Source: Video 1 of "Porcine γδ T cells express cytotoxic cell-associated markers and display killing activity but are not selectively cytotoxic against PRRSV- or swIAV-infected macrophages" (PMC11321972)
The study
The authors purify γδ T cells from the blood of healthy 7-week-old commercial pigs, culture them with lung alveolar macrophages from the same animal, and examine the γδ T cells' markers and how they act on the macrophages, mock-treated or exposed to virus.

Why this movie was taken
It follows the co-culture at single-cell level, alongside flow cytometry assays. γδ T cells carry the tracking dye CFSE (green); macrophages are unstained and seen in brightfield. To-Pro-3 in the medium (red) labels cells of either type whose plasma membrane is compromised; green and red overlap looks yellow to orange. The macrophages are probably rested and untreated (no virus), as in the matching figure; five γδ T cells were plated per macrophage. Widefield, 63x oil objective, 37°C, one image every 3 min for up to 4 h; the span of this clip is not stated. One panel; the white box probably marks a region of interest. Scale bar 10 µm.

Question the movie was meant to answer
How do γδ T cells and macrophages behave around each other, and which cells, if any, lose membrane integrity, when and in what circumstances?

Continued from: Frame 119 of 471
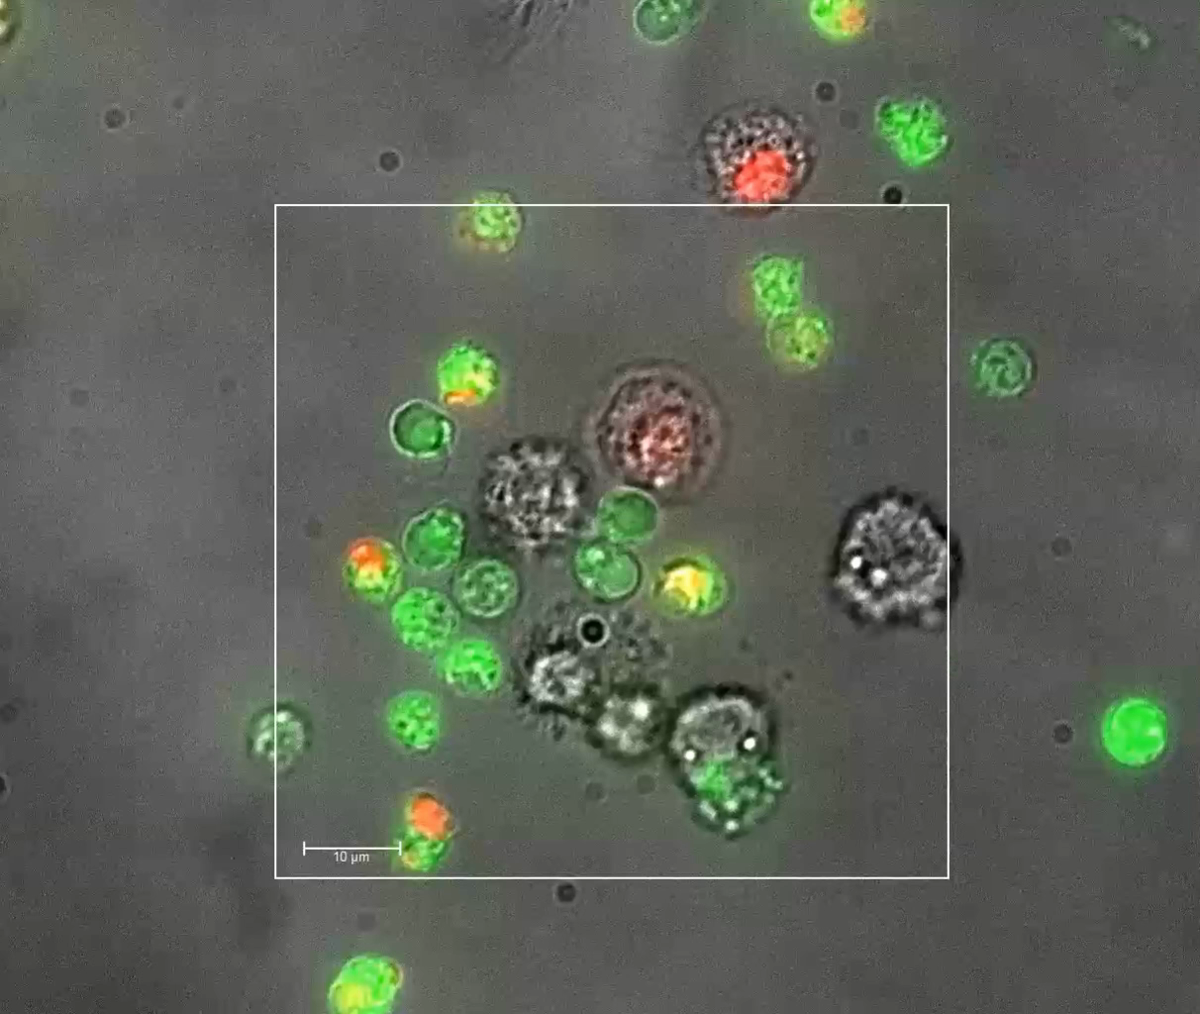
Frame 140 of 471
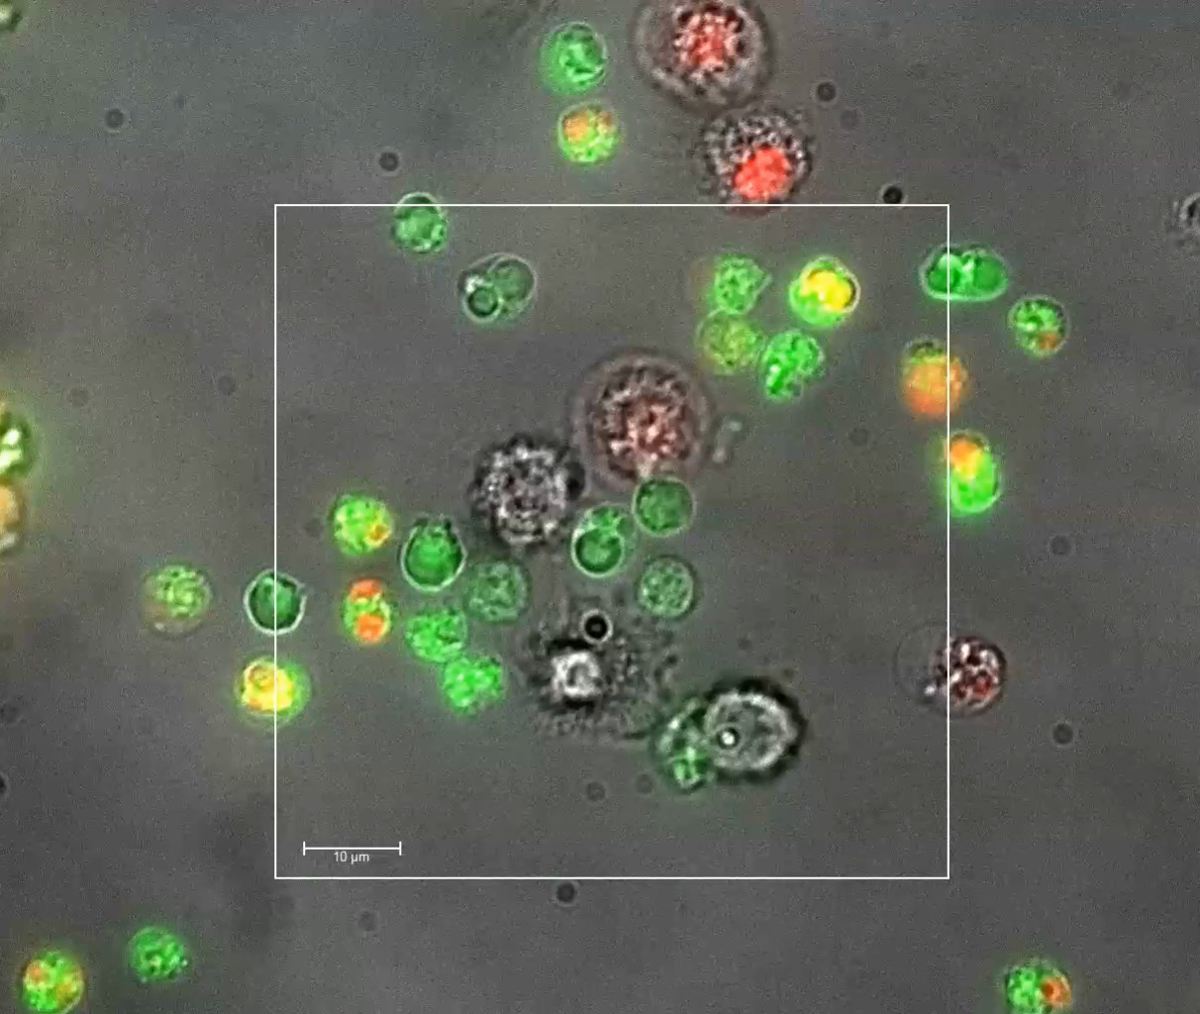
The left central macrophage begins to bleb while it still excludes To-Pro-3. In the first new image a dark, rounded knob stands out on its flank toward the faintly labelled macrophage, with a small pale sac just below it beside the T cells in the gap; in the second the knob is larger, projecting about 2 µm. Such blebs form where membrane lifts off a contracting cortex, as in early apoptosis, though a stressed cell that will recover can also bleb.

The γδ T cells around it remain an intact group: the ring-like T cell has barely moved and excludes the dye. The labelled T cell on the group's right gives way to an unlabelled one; because dead cells do not reseal, this is replacement rather than recovery. Several T cells entering at upper right, most already To-Pro-3-positive, shift roughly 20 µm in a broadly common direction, which fits drift.

The lower-right macrophage's CFSE material now projects as a lobe toward the spread macrophage, which weakens my case for complete engulfment and favours tethering. A large macrophage arrives already labelled. At right, the macrophage with bright inclusions disappears, and a smaller To-Pro-3-positive cell with a bleb-like halo and little CFSE appears nearby; collapse or a newcomer are equally plausible.

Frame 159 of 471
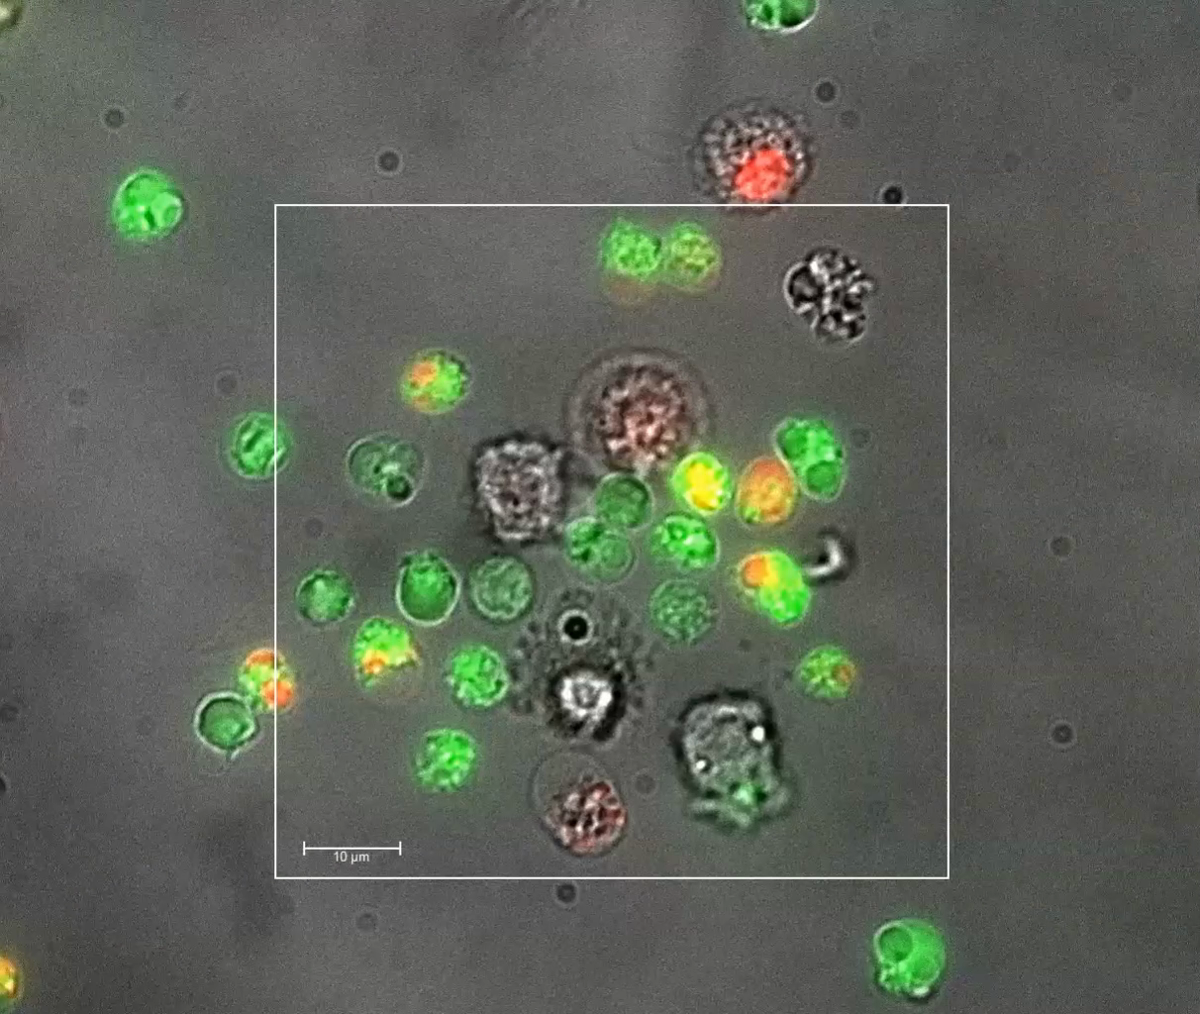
The left central macrophage changes shape further before its membrane fails. In the first new image its dark bleb is joined by pale, ragged material on the same T-cell-facing flank; in the second its granular body is compact and angular and has drawn back by roughly 1.5 µm. It still excludes To-Pro-3. Blebbing with contraction fits early apoptosis, but does not name the trigger.

The γδ T cells pile up around the central macrophages, though transport seems to do much of the gathering. From the right, intact and already To-Pro-3-positive T cells move in together by up to roughly 20 µm. Dead cells cannot crawl, so shared drift explains this better than chemotaxis. The ring-like T cell shifts only a few micrometres and stays unlabelled. A strongly To-Pro-3-positive T cell now lies against the faintly labelled macrophage, whose signal is unchanged, so its death preceded this contact.

The cell with the bleb-like halo, or a close lookalike, is now beneath the spread macrophage, so it too is loose. A CFSE-free, lobulated cell, perhaps a blebbing macrophage, drifts in while excluding To-Pro-3. The lower-right macrophage's CFSE dims, then reappears as a ragged lobe on its lower side, favouring material that turns with the cell, still tethered or incompletely engulfed.

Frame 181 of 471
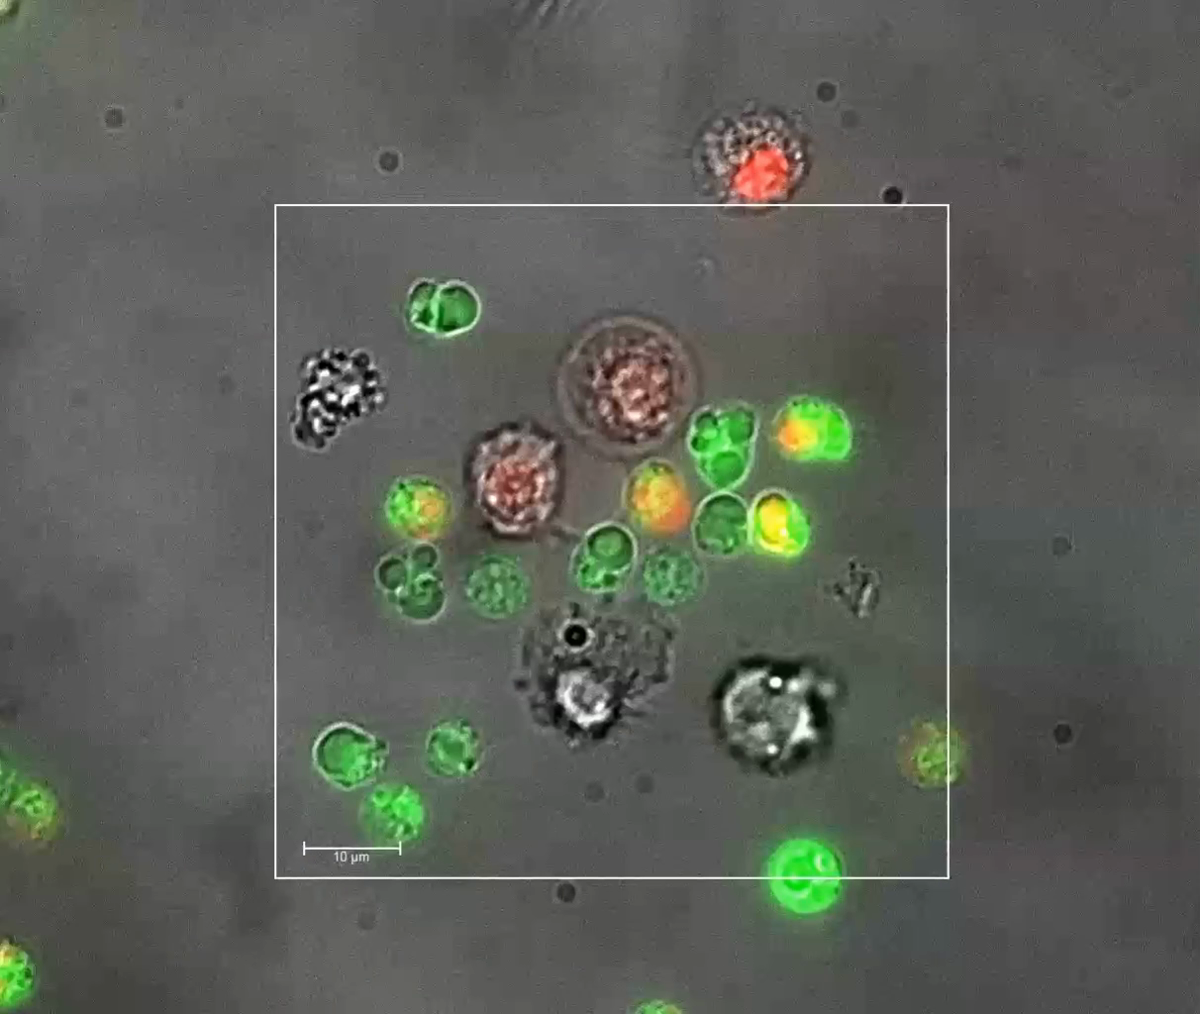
The left central macrophage loses membrane integrity, the first tracked macrophage seen to do so. It is essentially unlabelled at the start, then admits To-Pro-3 over three new images, probably about 9 min, its signal roughly doubling from the first to the third as the dye reaches its nucleic acids. On the flank that blebbed earlier, a pale, thin-walled bulge appears with the first dye, about 3 µm deep, and reaches about 6 µm in the next image. Blebbing followed by ballooning fits secondary necrosis, and was seen in other macrophages pushed into apoptosis (PMC5216131); other lytic deaths also balloon.

Two T cells in the gap, one of them bilobed, border the bulge and move aside as it grows. The ring-like T cell stays just below the macrophage. All three still exclude To-Pro-3. The order is compatible with delayed T cell killing, but culture stress could explain it, and no lytic delivery is visible. The faintly labelled macrophage shifts about 3 µm away, perhaps pushed by the bulge.

The spread macrophage extends a lamella and stays unlabelled, while the lower-right one rounds up and loses its visible CFSE lobe, through detachment, rotation or uptake. Several multilobed, probably blebbing T cells also exclude the dye.

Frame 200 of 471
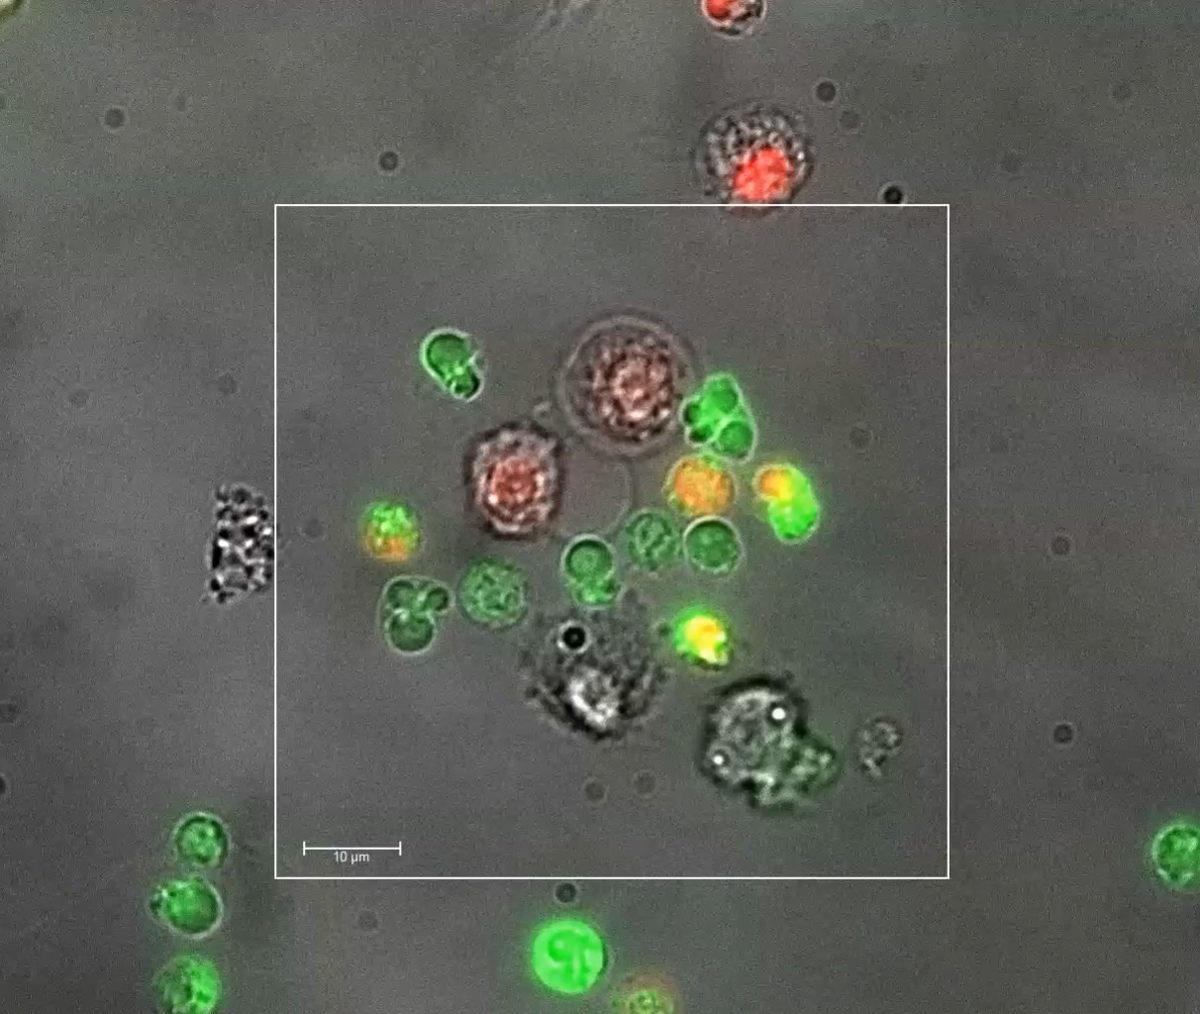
The left central macrophage continues to fail as a barrier, and its swelling now shows clearly. In the single new image, probably 3 min later, a thin-walled, nearly empty bulge reaches about 7 µm from the cell toward the γδ T cells, while To-Pro-3 stays in the granular body. Membrane lifted off the cytoskeleton and inflated by water entry would look like this, as in lytic death or secondary necrosis. The To-Pro-3-positive T cell beside it shifts away, pushed by the bulge or drifting. The ring-like T cell and its lobed neighbours still exclude the dye, so this macrophage's failure has not yet spread to them.

The lower-right macrophage shows its ragged CFSE lobe again, so detachment is unlikely and rotation or defocus better explains its disappearance. A compact, To-Pro-3-positive T cell arrives between it and the spread macrophage, which partly retracts its lamella. Both macrophages remain To-Pro-3-negative. Three T cells move out of the box at lower left together with little change in arrangement, again fitting drift.

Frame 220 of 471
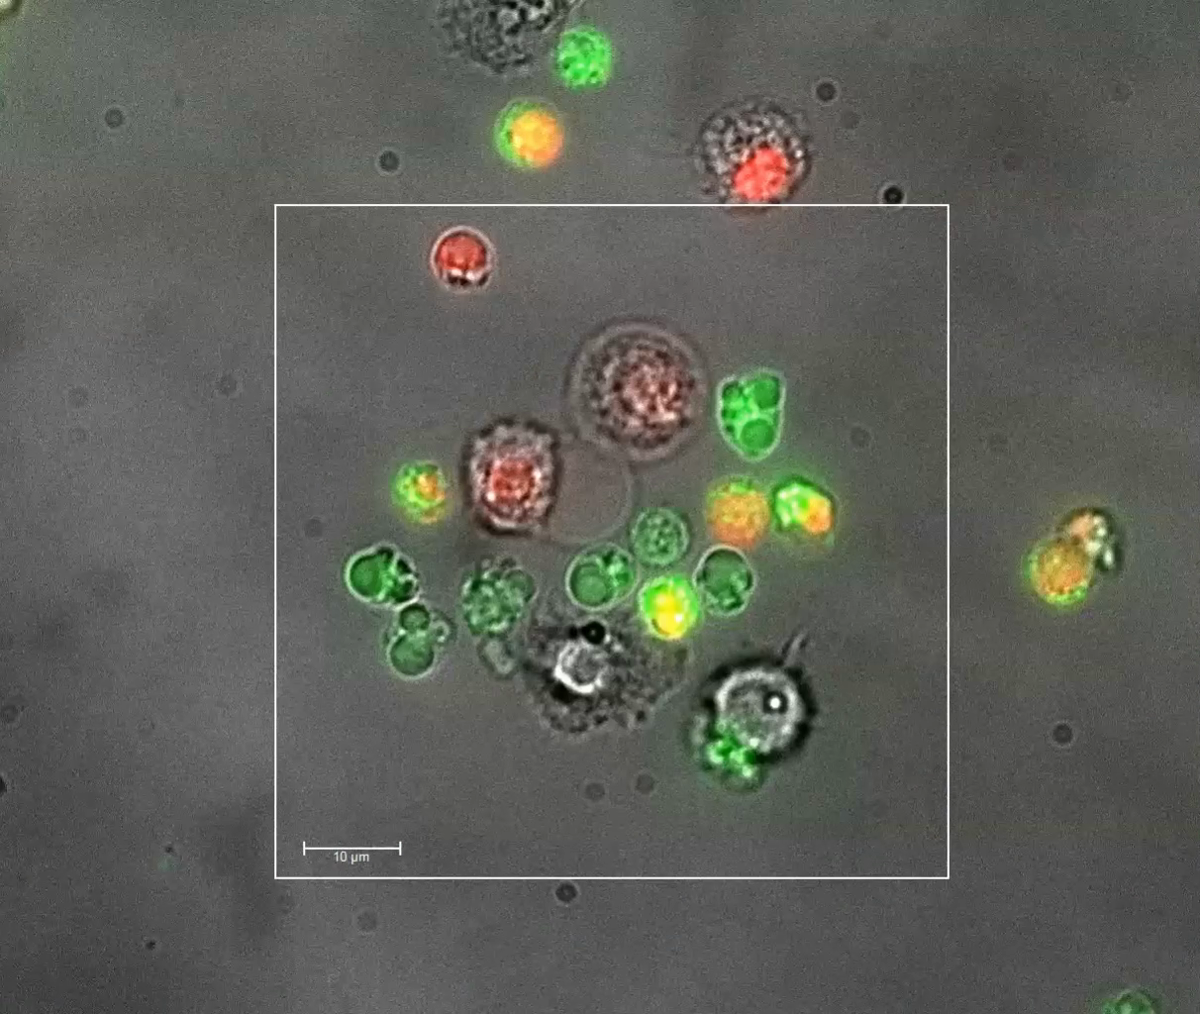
The left central macrophage is still taking up To-Pro-3, and its bulge is still inching outward. Over two new images the signal rises further, concentrated in the granular body, and the bulge deepens slightly from about 7 µm. Swelling that slows while dye keeps entering fits osmotic pressure dissipating through a leaky membrane.

The ring-like γδ T cell, which has lain just below this macrophage throughout, is disturbed next. Round and granular until now, it becomes ragged in the first new image, then lobed, with a pale, nearly CFSE-free sac close by. It still excludes To-Pro-3, so it is probably blebbing apoptotically, and the sac could be a shed bleb or a separate body. Factors released by the dying macrophage could contribute, but nothing shows it.

A CFSE-bearing T cell and a small To-Pro-3-positive cell without evident CFSE both move down past the left macrophage's side of the group or toward it, a shared direction that again favours drift. The spread macrophage broadens toward a dead T cell that settled near its margin, possibly early phagocytic contact. The lower-right macrophage rounds up and turns with its CFSE beads; both still exclude the dye.

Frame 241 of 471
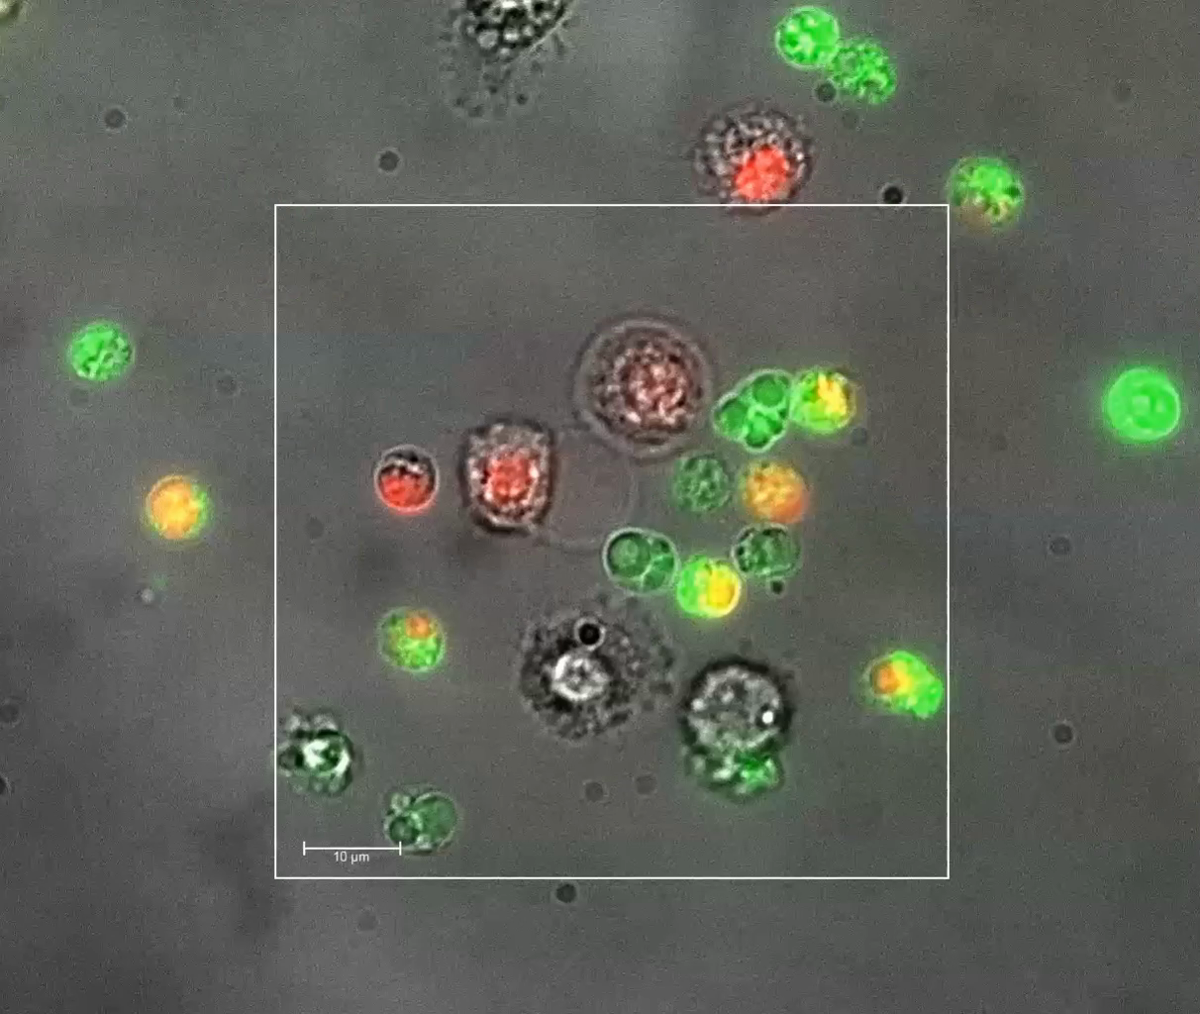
The ring-like γδ T cell leaves the dead left macrophage after lying beside it for probably about 45 min. It is ragged, with a CFSE-poor sac next to it in the first two new images, shifts a few micrometres in the second, and by the third a ragged, beaded T cell, almost certainly the same one, lies some 20 µm away down and to the left. It still excludes To-Pro-3, so blebbing has run ahead of membrane failure, and whatever held it there has let go.

The left macrophage itself stays put. Its To-Pro-3 signal keeps rising, and its bulge reaches about 8 µm. The T cells to the bulge's lower right shift about 4 µm together, two To-Pro-3-positive ones included; dead cells cannot crawl, so passive displacement fits best.

One T cell in that group changes from smooth and round to ragged, with small surface beads, and the one beside the faintly labelled macrophage rearranges its lobes. Both exclude To-Pro-3. New To-Pro-3-positive arrivals were already labelled.

The lower-right macrophage's CFSE beads swing from one flank to the other, then underneath, so they are firmly attached. The spread macrophage rounds its margin; both still exclude To-Pro-3, so the left macrophage's death has not spread to them.

